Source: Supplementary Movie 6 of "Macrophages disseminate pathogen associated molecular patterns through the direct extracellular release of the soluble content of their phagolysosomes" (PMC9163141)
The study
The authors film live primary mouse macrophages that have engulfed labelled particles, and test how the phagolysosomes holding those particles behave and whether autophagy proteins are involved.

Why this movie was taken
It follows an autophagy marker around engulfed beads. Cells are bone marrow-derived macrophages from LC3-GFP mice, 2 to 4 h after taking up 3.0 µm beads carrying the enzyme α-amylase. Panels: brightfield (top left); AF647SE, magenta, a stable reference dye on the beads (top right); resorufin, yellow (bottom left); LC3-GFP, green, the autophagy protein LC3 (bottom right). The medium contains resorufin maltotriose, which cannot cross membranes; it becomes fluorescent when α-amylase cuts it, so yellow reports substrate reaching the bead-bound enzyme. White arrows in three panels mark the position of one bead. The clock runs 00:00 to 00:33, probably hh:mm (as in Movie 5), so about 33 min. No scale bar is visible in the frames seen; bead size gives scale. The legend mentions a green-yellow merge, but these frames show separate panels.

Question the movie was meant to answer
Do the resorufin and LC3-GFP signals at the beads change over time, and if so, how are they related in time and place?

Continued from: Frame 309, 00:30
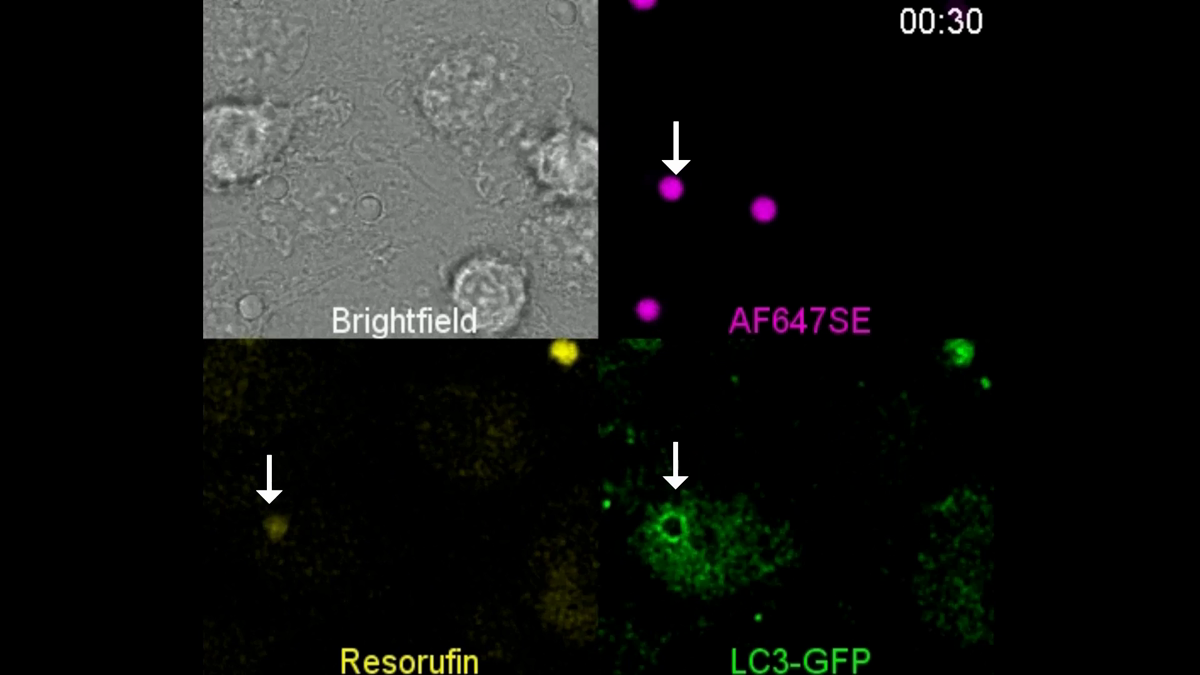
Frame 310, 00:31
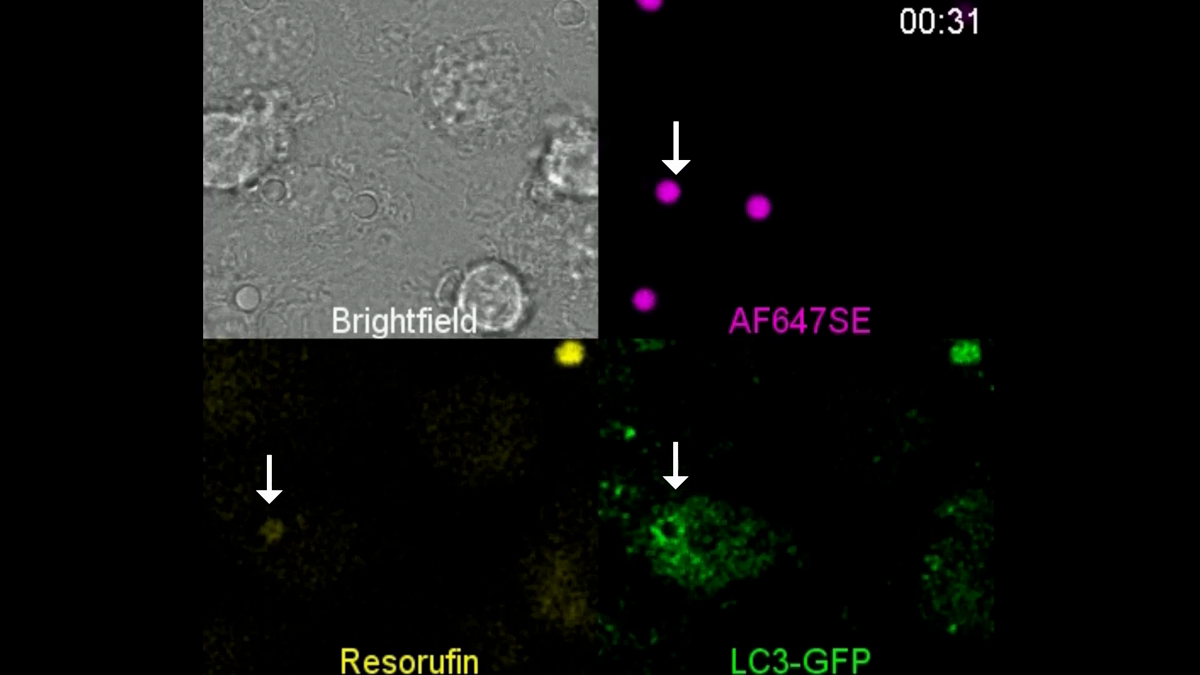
The arrowed phagolysosome is starting to lose product while keeping its LC3 coat. Resorufin has dropped by about a quarter since 00:30 and is less bead-shaped, though still far above background, while AF647SE stays bright. LC3-GFP still encircles the bead at nearly its 00:30 brightness; the coat is more uneven, strongest on the side away from the second bead, and brightfield shows a focus change that could account for that. The coat has thus outlived the brightest phase of the pulse without itself clearly declining. The falling product could be escaping or being made more slowly, for instance as the compartment reseals or re-acidifies; nothing here separates these.

The second bead still has no resorufin or distinct ring. At the corner bead, the LC3-GFP patch fills the bead much as its intense resorufin does, without a dark centre. The arrowed bead's resorufin barely shows in the LC3-GFP panel, so bleed-through is unlikely to make this patch, but without a hollow ring it is weak evidence for a coat.

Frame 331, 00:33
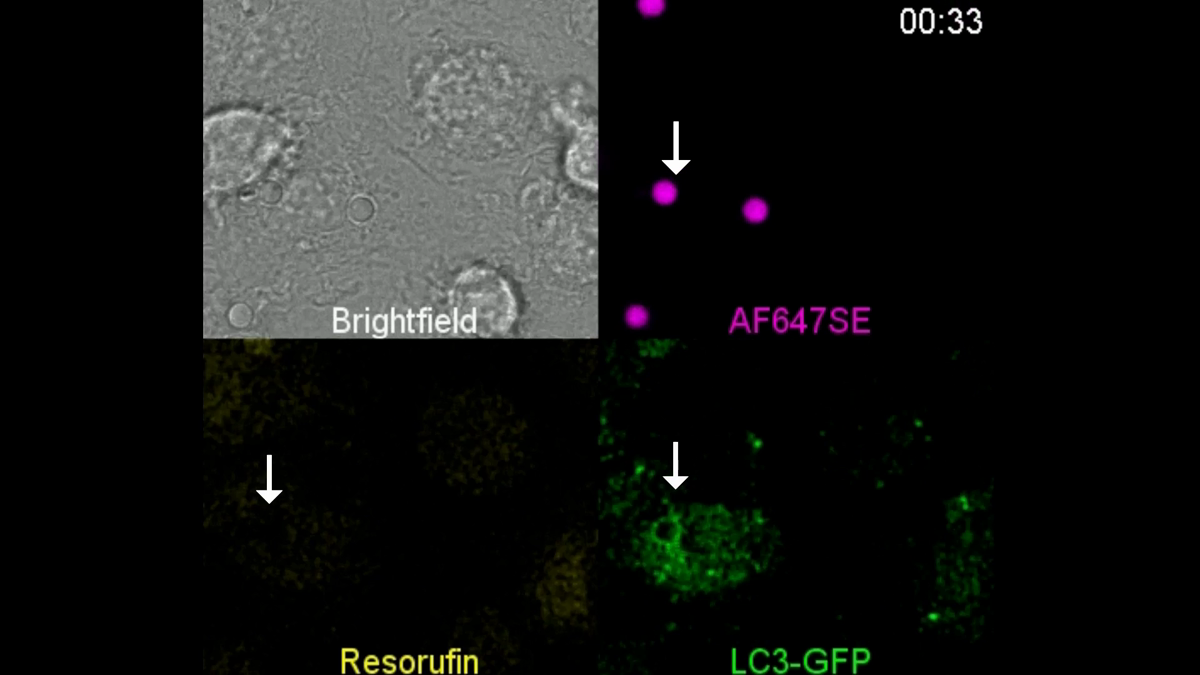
The arrowed phagolysosome has ended its fourth resorufin pulse while keeping its LC3 coat. Product is down to about half its peak at 00:32 and gone by 00:33, yet LC3-GFP still encircles the bead and AF647SE remains bright. The ring is now dimmer than at 00:30, roughly 70% of that brightness, so the coat may be beginning to fade.

LC3 thus followed resorufin onset and outlasted the pulse in all four rounds, with overlap when the pulse was longer. This fits repeated membrane or ion disturbance triggering local, reversible LC3 lipidation, perhaps alongside resealing or re-acidification. Neither repair nor a causal role for LC3 is measured, and this coat's removal lies beyond the movie.

The second bead stays without resorufin or a clear ring, supporting compartment-specific control. At the top-edge bead, resorufin is absent at 00:32 and present again at 00:33, beneath an LC3-GFP patch that was already there. That bead never shows a clear ring and is cut by the edge of the view, so its LC3 cannot be tied to the return of product.

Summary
This macrophage stores swallowed beads in phagolysosomes whose isolation from the medium can fail briefly and locally. Resorufin appears when substrate meets active amylase; LC3-GFP rings show LC3 gathering around the compartment, probably by lipidation onto its membrane.

At 00:00 the arrowed phagolysosome had neither signal. It then went through four rounds, with resorufin onsets at 00:01, 00:07, 00:16 and 00:27, falling to background by 00:03, 00:10, 00:18 and 00:33. LC3 rings were clear at 00:03 to 00:04, 00:08 to 00:10, 00:18 and 00:28 to 00:33. The first three coats were lost within one to two minutes of their brightest point; the fourth, dimmer by then, remained at the end. AF647SE stayed bright throughout, so the bead never left view. Brief opening, vesicle delivery or a pH rise acting on stored substrate could each drive a pulse. In a companion movie of the study (Movie 3), phagolysosomes abruptly lose soluble peptide and acidity, one at a time, each within a few minutes. Such loss of contents favours opening, although that movie uses other beads and activated cells. The second bead in the same macrophage made no detectable resorufin and gained no convincing coat.

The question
Both signals change over time, and at the arrowed bead they are linked. Resorufin appeared first in all four rounds; a recognizable LC3 ring followed about one to two minutes later at the same bead and outlasted the product. The two overlapped during the longer second and fourth pulses, so LC3 does not wait for resorufin to vanish. The rings at 00:03, 00:10, 00:18 and 00:33 surround a bead with no detectable resorufin; 00:00 and 00:26 show both signals absent.

The movie answers this clearly for one phagolysosome, but only partly in general. The top-edge bead already held product at 00:00 and later went dark and lit again, with LC3 lying over it throughout but no clear ring; the corner bead showed both signals together, but its onset was out of view. The movie cannot show whether LC3 causes repair, resealing or re-acidification.

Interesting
First, one phagolysosome pulsed four times while its neighbour stayed silent. It may carry a persistent weak spot or keep receiving fluid, but the neighbour's amylase could simply be inactive. The difference is clear, its cause unknown. Raising pH or permeabilizing membranes would test the neighbour's enzyme; a pH dye and a membrane-damage marker such as galectin-3 could follow both beads.

Second, LC3 coats vanished within minutes, perhaps through ATG4 cleavage or departure of coated membrane. I am fairly confident of the loss, though focus changes blur its timing. Fast three-dimensional imaging with a phagolysosome membrane marker, with and without ATG4, could separate these.

Third, amylase made detectable product again after each dark spell, with onsets 6, 9 and 11 minutes apart and nearly equal peak brightness. A bead carrying a different enzyme also pulses twice in Movie 4. Equal peaks fit fresh medium entering each time better than a stored supply being used up, but one image per minute could miss the true peaks. The recurrence is clear; the lengthening may be chance. Washing out substrate between pulses and tracking many beads would test both.

